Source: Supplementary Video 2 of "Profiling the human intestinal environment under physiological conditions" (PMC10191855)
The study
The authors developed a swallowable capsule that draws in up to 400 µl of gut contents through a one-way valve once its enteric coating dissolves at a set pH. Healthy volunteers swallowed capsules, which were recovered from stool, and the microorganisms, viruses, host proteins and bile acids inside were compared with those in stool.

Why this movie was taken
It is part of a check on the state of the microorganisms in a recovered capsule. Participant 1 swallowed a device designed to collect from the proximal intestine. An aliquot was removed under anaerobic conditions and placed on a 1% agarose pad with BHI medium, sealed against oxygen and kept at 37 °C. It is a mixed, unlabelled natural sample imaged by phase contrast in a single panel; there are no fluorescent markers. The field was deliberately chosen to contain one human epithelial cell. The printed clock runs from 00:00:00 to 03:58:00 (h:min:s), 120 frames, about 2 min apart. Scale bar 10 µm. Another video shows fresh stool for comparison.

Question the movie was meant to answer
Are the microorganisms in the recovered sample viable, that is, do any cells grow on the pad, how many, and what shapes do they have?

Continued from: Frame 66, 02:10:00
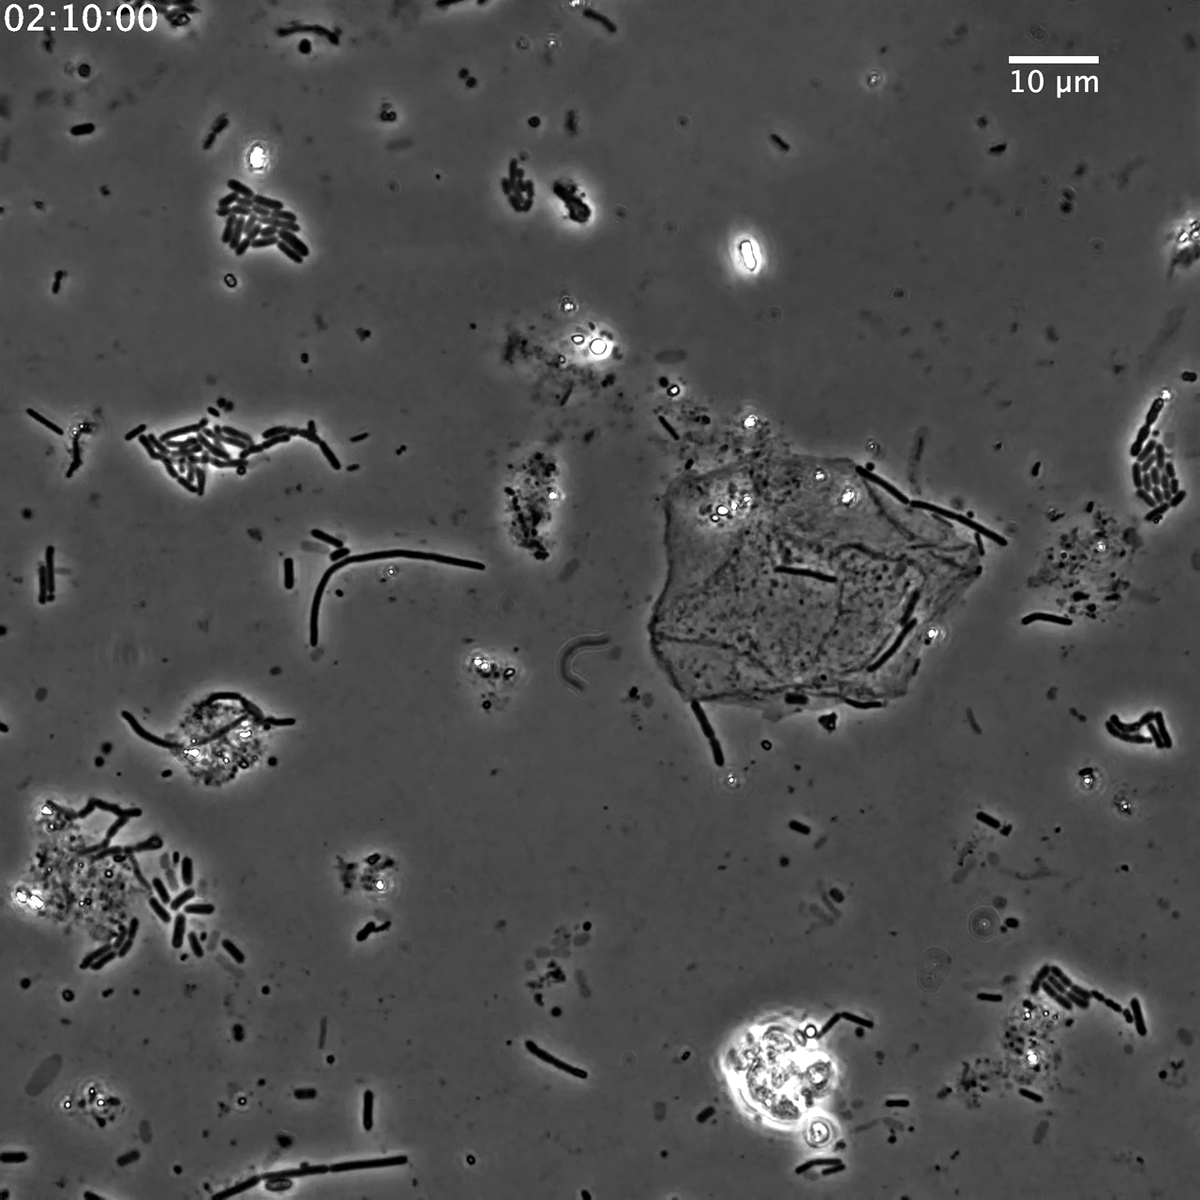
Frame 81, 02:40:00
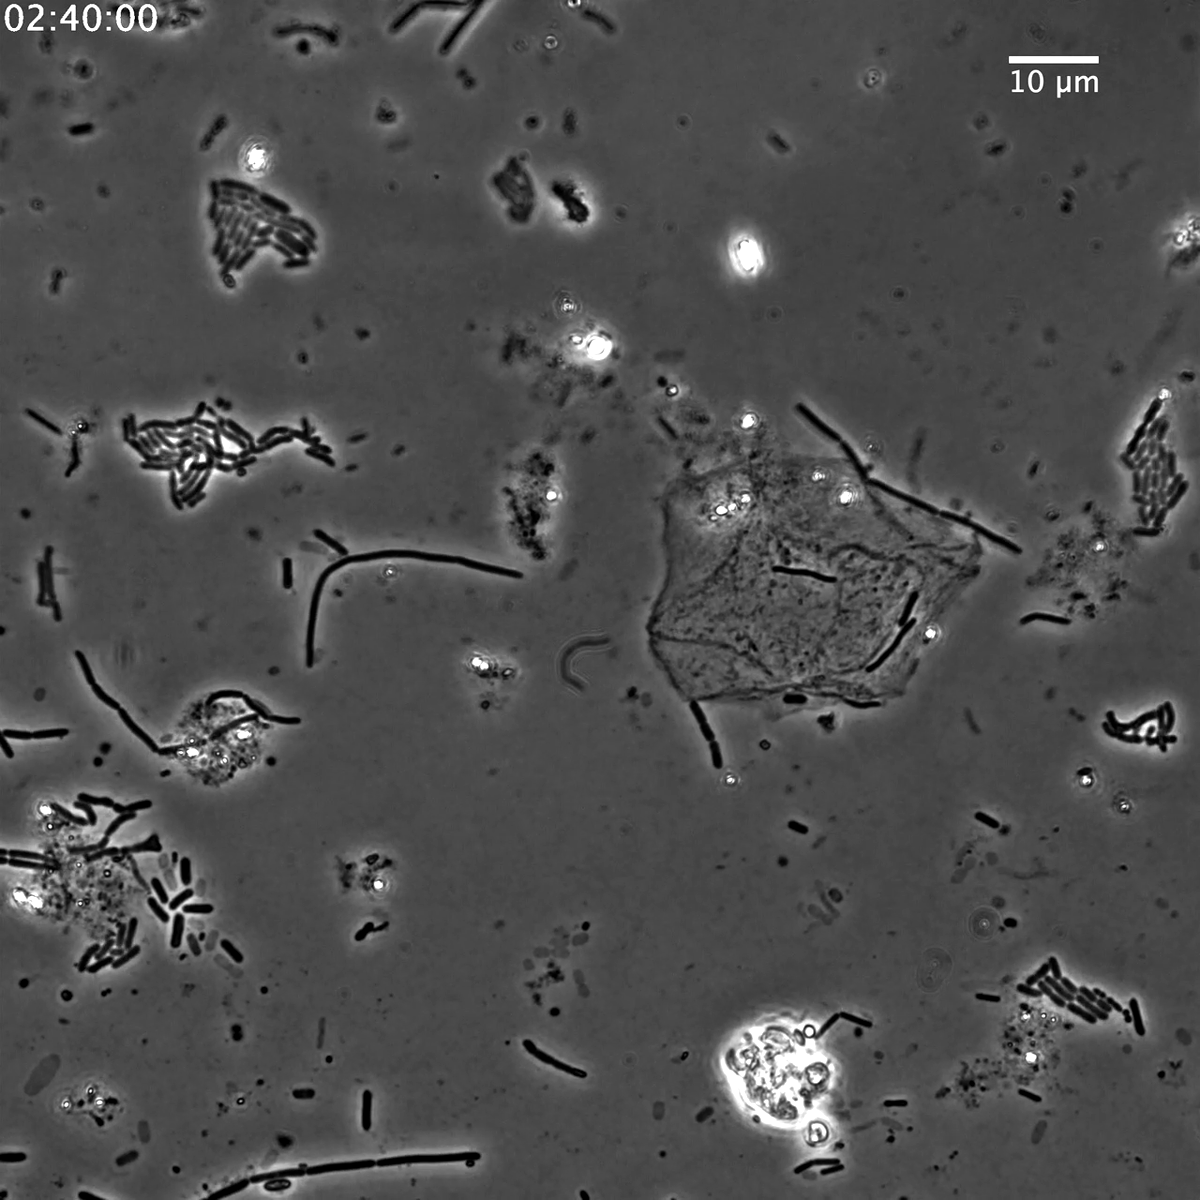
The recovered lineages keep growing, and their form now depends mostly on whether daughters let go. In the long-chain colony, the rod at the right end stays whole until about 02:36, then lies as short offset pieces by 02:40, as expected if its last wall links snapped. The groups by the upper-left refractile body, at the right edge and beside the lower-right debris add more short rods.

Other lineages stay end to end. The chain on the epithelial cell's upper-right edge extends from about 19 to 31 µm and now projects past that cell. The bent rod left of the epithelial cell reaches about 33 µm, still without a clear break. Both its arms lengthen by about a quarter, so growth is not confined to one tip, but its relative rate has slowed to a doubling of about 90 min.

One slender rod by the lower-left debris does something different: its swollen tip, pale at the centre at 02:10, becomes triangular, as if starting to fork. It may be a branching cell, a wall defect or two daughters splaying apart.

Rods at the left and top edges grew or were pushed in from outside, so they are not newly awakened cells. The rod at the epithelial cell's centre lengthens only slightly, to about 7.5 µm. The faded stubby rods stay pale, and their dark neighbours do not grow.

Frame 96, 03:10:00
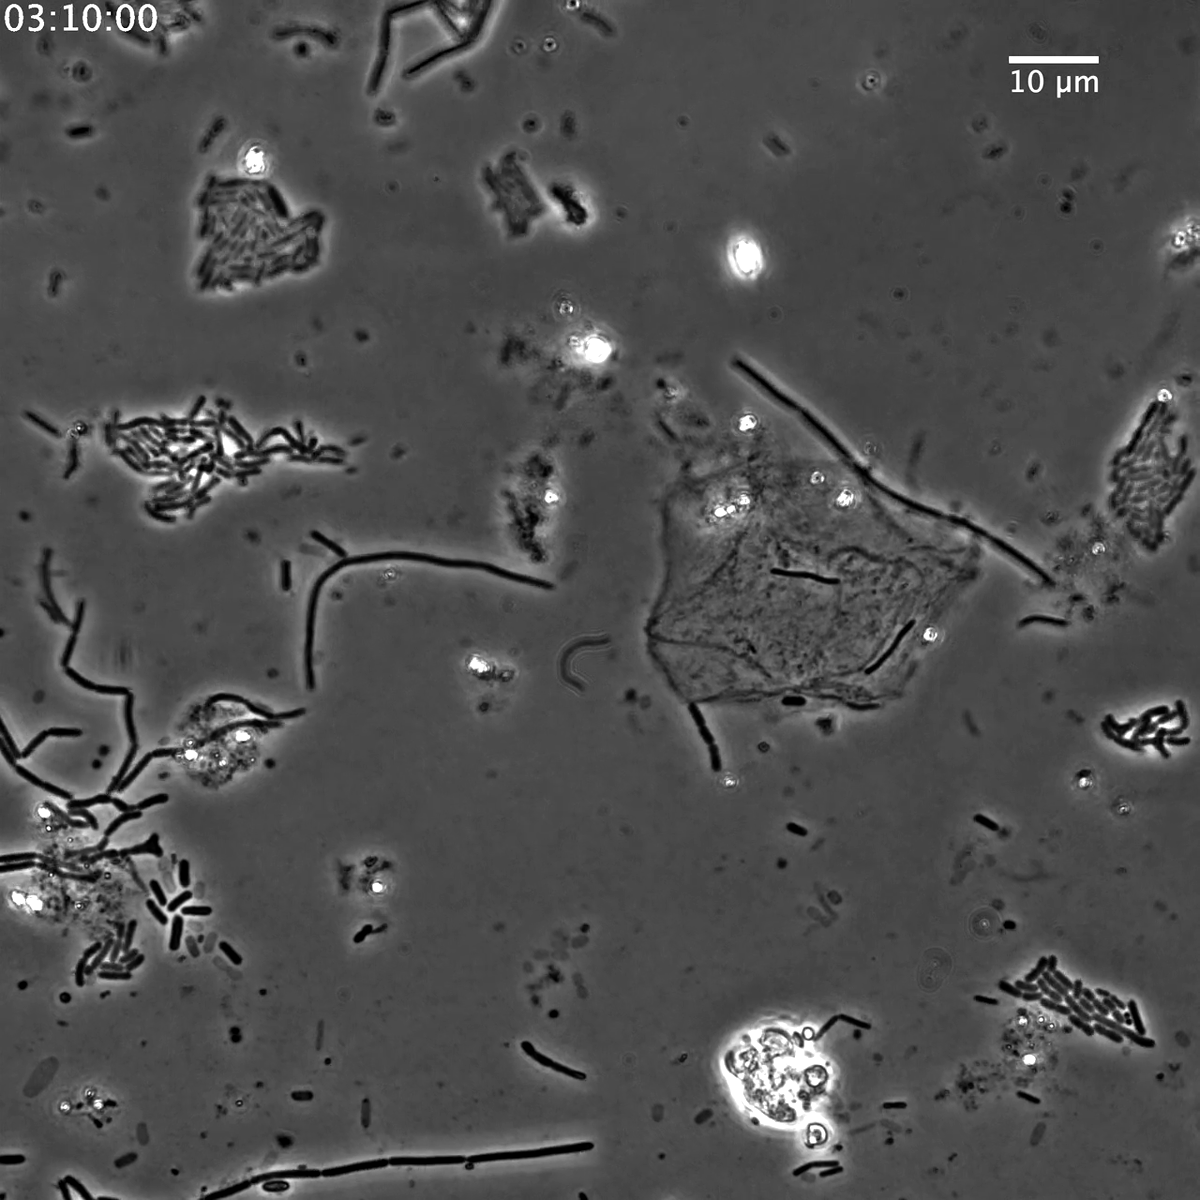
The chain-forming lineages keep dividing while their daughters stay attached, and continued growth now folds the chains. At the left, the chain running into debris bends sharply into a zigzag by about 02:56, with straight segments between the corners. The corners are probably flexible links between finished daughters, which give way when growth meets drag from the agarose or debris. The straighter chain on the epithelial cell's upper-right edge lengthens from about 31 to 44 µm, a doubling in roughly an hour.

The bent rod adds only about 6 µm to its 33 µm, which extends its slowing. The compact colonies keep widening. So does the grey clump to the right of the upper-left colony; it descends from the rod that split at 28 min, and it lies slightly out of focus. By the lower-left debris, the swollen tip has become a Y. Forked ends like this occur in some Bifidobacterium species (PMC5359755), although shape cannot identify it.

Intact-looking cells can still fail. At about 03:00 an isolated dark rod above the bottom chain turns grey within minutes, probably through lysis. At the same time the short rod at the epithelial cell's right side thins and vanishes, leaving no ghost, by lysis or detachment. Another stubby rod is starting to fade; the rest are static.

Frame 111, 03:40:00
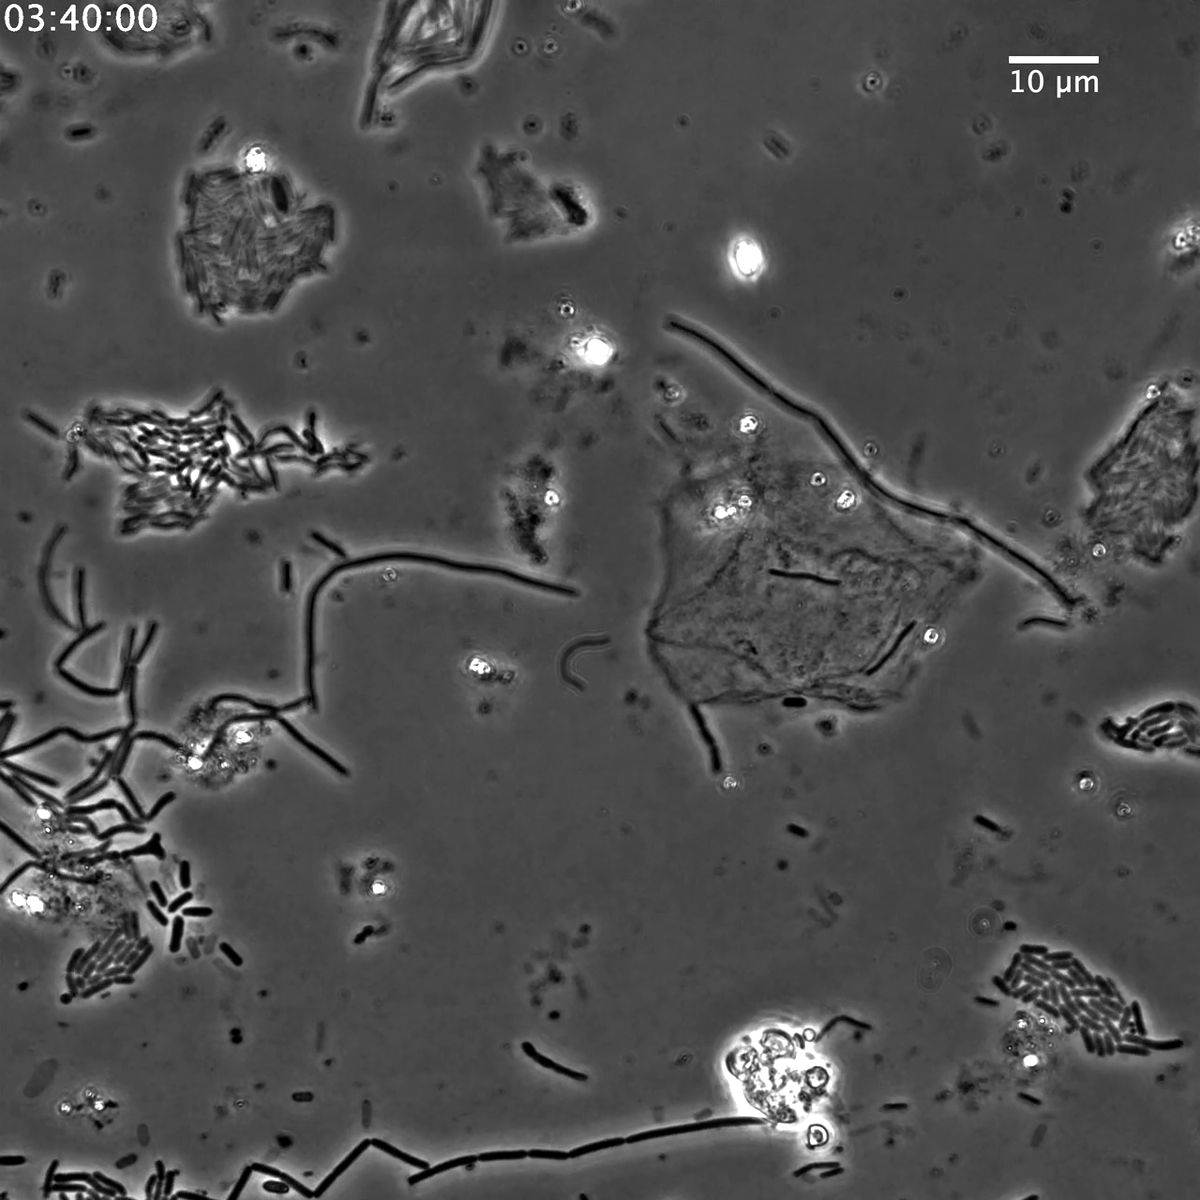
Growing chains now meet solid obstacles, and the load falls on their joints. The bottom chain's tip reaches the refractile body by about 03:30. The chain behind it then folds, and by 03:40 two segments end side by side, as expected if a compressed joint gave way. This supports the flexible-link idea and suggests that blocked growth can help separate finished daughters. The left-hand zigzag also tightens, with ends splaying at several corners.

Growth is uneven in pace. The chain on the epithelial cell's upper-right edge extends from about 44 to 58 µm, so its doubling has slowed to roughly 80 min, and the bent rod adds only about 4 µm. General nutrient depletion or acid build-up cannot easily explain this, because the bottom chain's tip was speeding up, from about 0.5 to 0.8 µm per minute, until it met the obstacle, and compact colonies still enlarge quickly. Lineage-specific limits or local drag fit better.

In the upper-left colony one dark rod, a daughter that was still lengthening before about 02:40, neither grows nor divides and becomes enclosed as its relatives grow around it. Arrest can therefore arise inside a thriving lineage. One more stubby rod fades to grey; the remaining dark ones do not grow.

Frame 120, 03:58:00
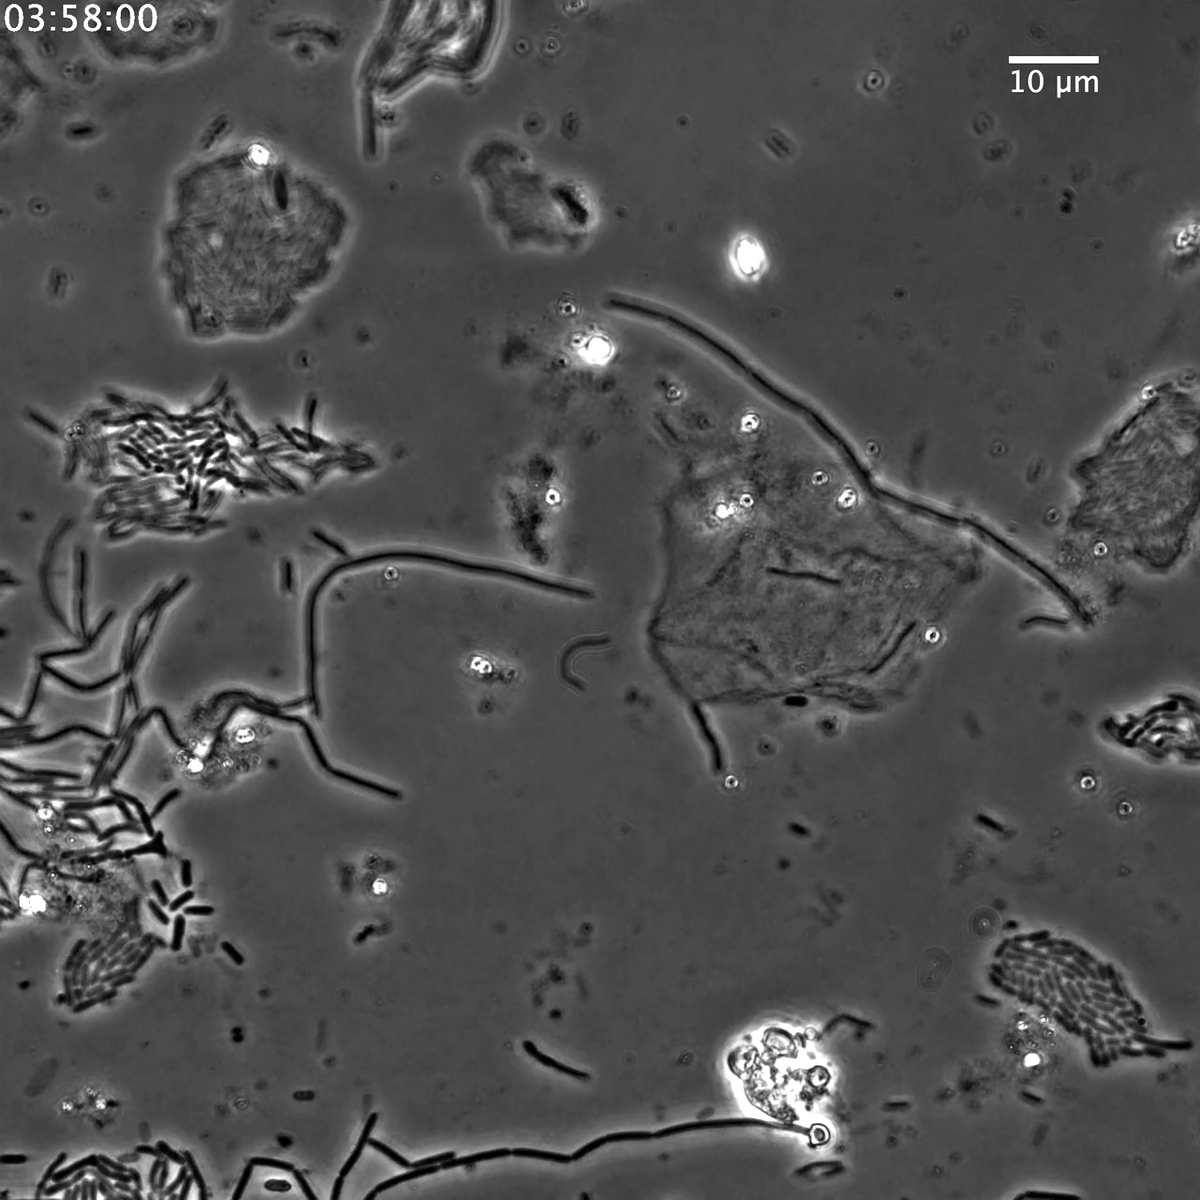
By the last frame the recovered lineages are still growing, so the sample holds viable bacteria of several growth forms. The chain on the epithelial cell's upper-right edge extends from about 58 to 67 µm. Its doubling, now roughly 85 min, is about twice as long as at its fastest near 02:00, and its right-hand end has stopped advancing at the neighbouring debris. The upper-left colony still widens in all directions at an undiminished pace, so the medium is not generally exhausted. The bent rod, adding only 2 to 3 µm, is probably slowing for reasons of its own, although its lower tip now also abuts another chain.

Growth keeps reshaping the chains. The bottom chain's tip slides along the refractile body while a corner behind it splits open at about 03:46, consistent with a joint giving way. The chain leaving the left-hand debris kinks as it advances, and two splayed ends above it come together side by side.

The dark stubby rods, several isolated rods and most small round cells never visibly grow. They may be dead, dormant or unsuited to BHI; those that faded to ghosts have probably died. This one chosen field cannot give the viable fraction.

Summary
A capsule's mixed gut community is given warmth, rich medium and no oxygen, and viable cells reveal themselves by turning nutrients into new envelope and daughters. Some rods lengthened within 20 min. By 28 min the first daughters were separating, and by 70 min the first microcolonies were forming.

By 02:10 form depended largely on whether daughters let go. Short rods that released one another packed into compact monolayers. Others stayed end to end. The chain on the epithelial cell's edge grew from about 5 to 67 µm; its doubling time shortened from over 80 min at first to about 40 min near 02:00, as if leaving a lag, then lengthened again to about 80 min. From about 02:56 chains folded into zigzags, probably at flexible joints between finished daughters, as growth met drag and obstacles.

Many cells never grew, including most round cells and the stubby cluster, and a few of these faded to ghosts. Some grew only a little: the rod at the epithelial cell's centre went from about 5.5 to 8 µm, and the one at its lower corner from about 4 to 7.5 µm by 02:10, formed a septum and then almost stopped. The pale curved thread beside the human cell is dirt in the light path, because it stays put while everything else drifts.

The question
Yes, some recovered bacteria are viable, and the movie shows this clearly: compare 00:00 with 02:10 and 03:58. It answers the number only partly. I see sustained growth at a dozen or more sites, some with several founders and some entered from outside, among many more dark cells that did not grow. The companion stool movie likewise shows a minority building colonies and chains while many cells stay static. The field was chosen, and non-growing cells may be dormant or unsuited to BHI, so no viable fraction follows. The growing shapes are short rods in compact colonies, slender rods in looser groups, jointed chains, one long bent filament and one rod with a forked tip. I saw no round cell grow convincingly. Shape cannot name species, nor show how the cells changed after collection.

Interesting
First, the bent rod reaches about 46 µm without a clear break, and its doubling lengthens from about an hour to over two hours by 03:10 while compact colonies keep their pace. It may be a filament blocked in division, perhaps by DNA damage, or a chain with hidden septa. The slowing is fairly certain, the cause is not. Membrane and DNA dyes would show septa and nucleoids.

Second, a slender rod beside the lower-left debris swells at its tip by 01:40 and forks into a Y by about 02:54. Some Bifidobacterium species are naturally bifid (PMC5359755), which would suit a gut sample, but a wall defect or splaying daughters could look similar. I am fairly sure of the fork, not of its cause. A cell-wall growth dye and genus-specific in situ hybridisation would test this.

Third, some non-growing dark rods turn grey while close neighbours stay dark: two stubby cells at 01:48 to 02:02, a rod on the human cell by 02:08, an isolated rod at about 03:00 and another stubby cell later. Delayed lysis by autolysins or phage is plausible; defocus cannot explain cells fading one by one in a sharp field. I am fairly sure of the loss of contrast, less so of lysis. A dye excluded by intact membranes would test lysis, and phage sequencing could test one cause.

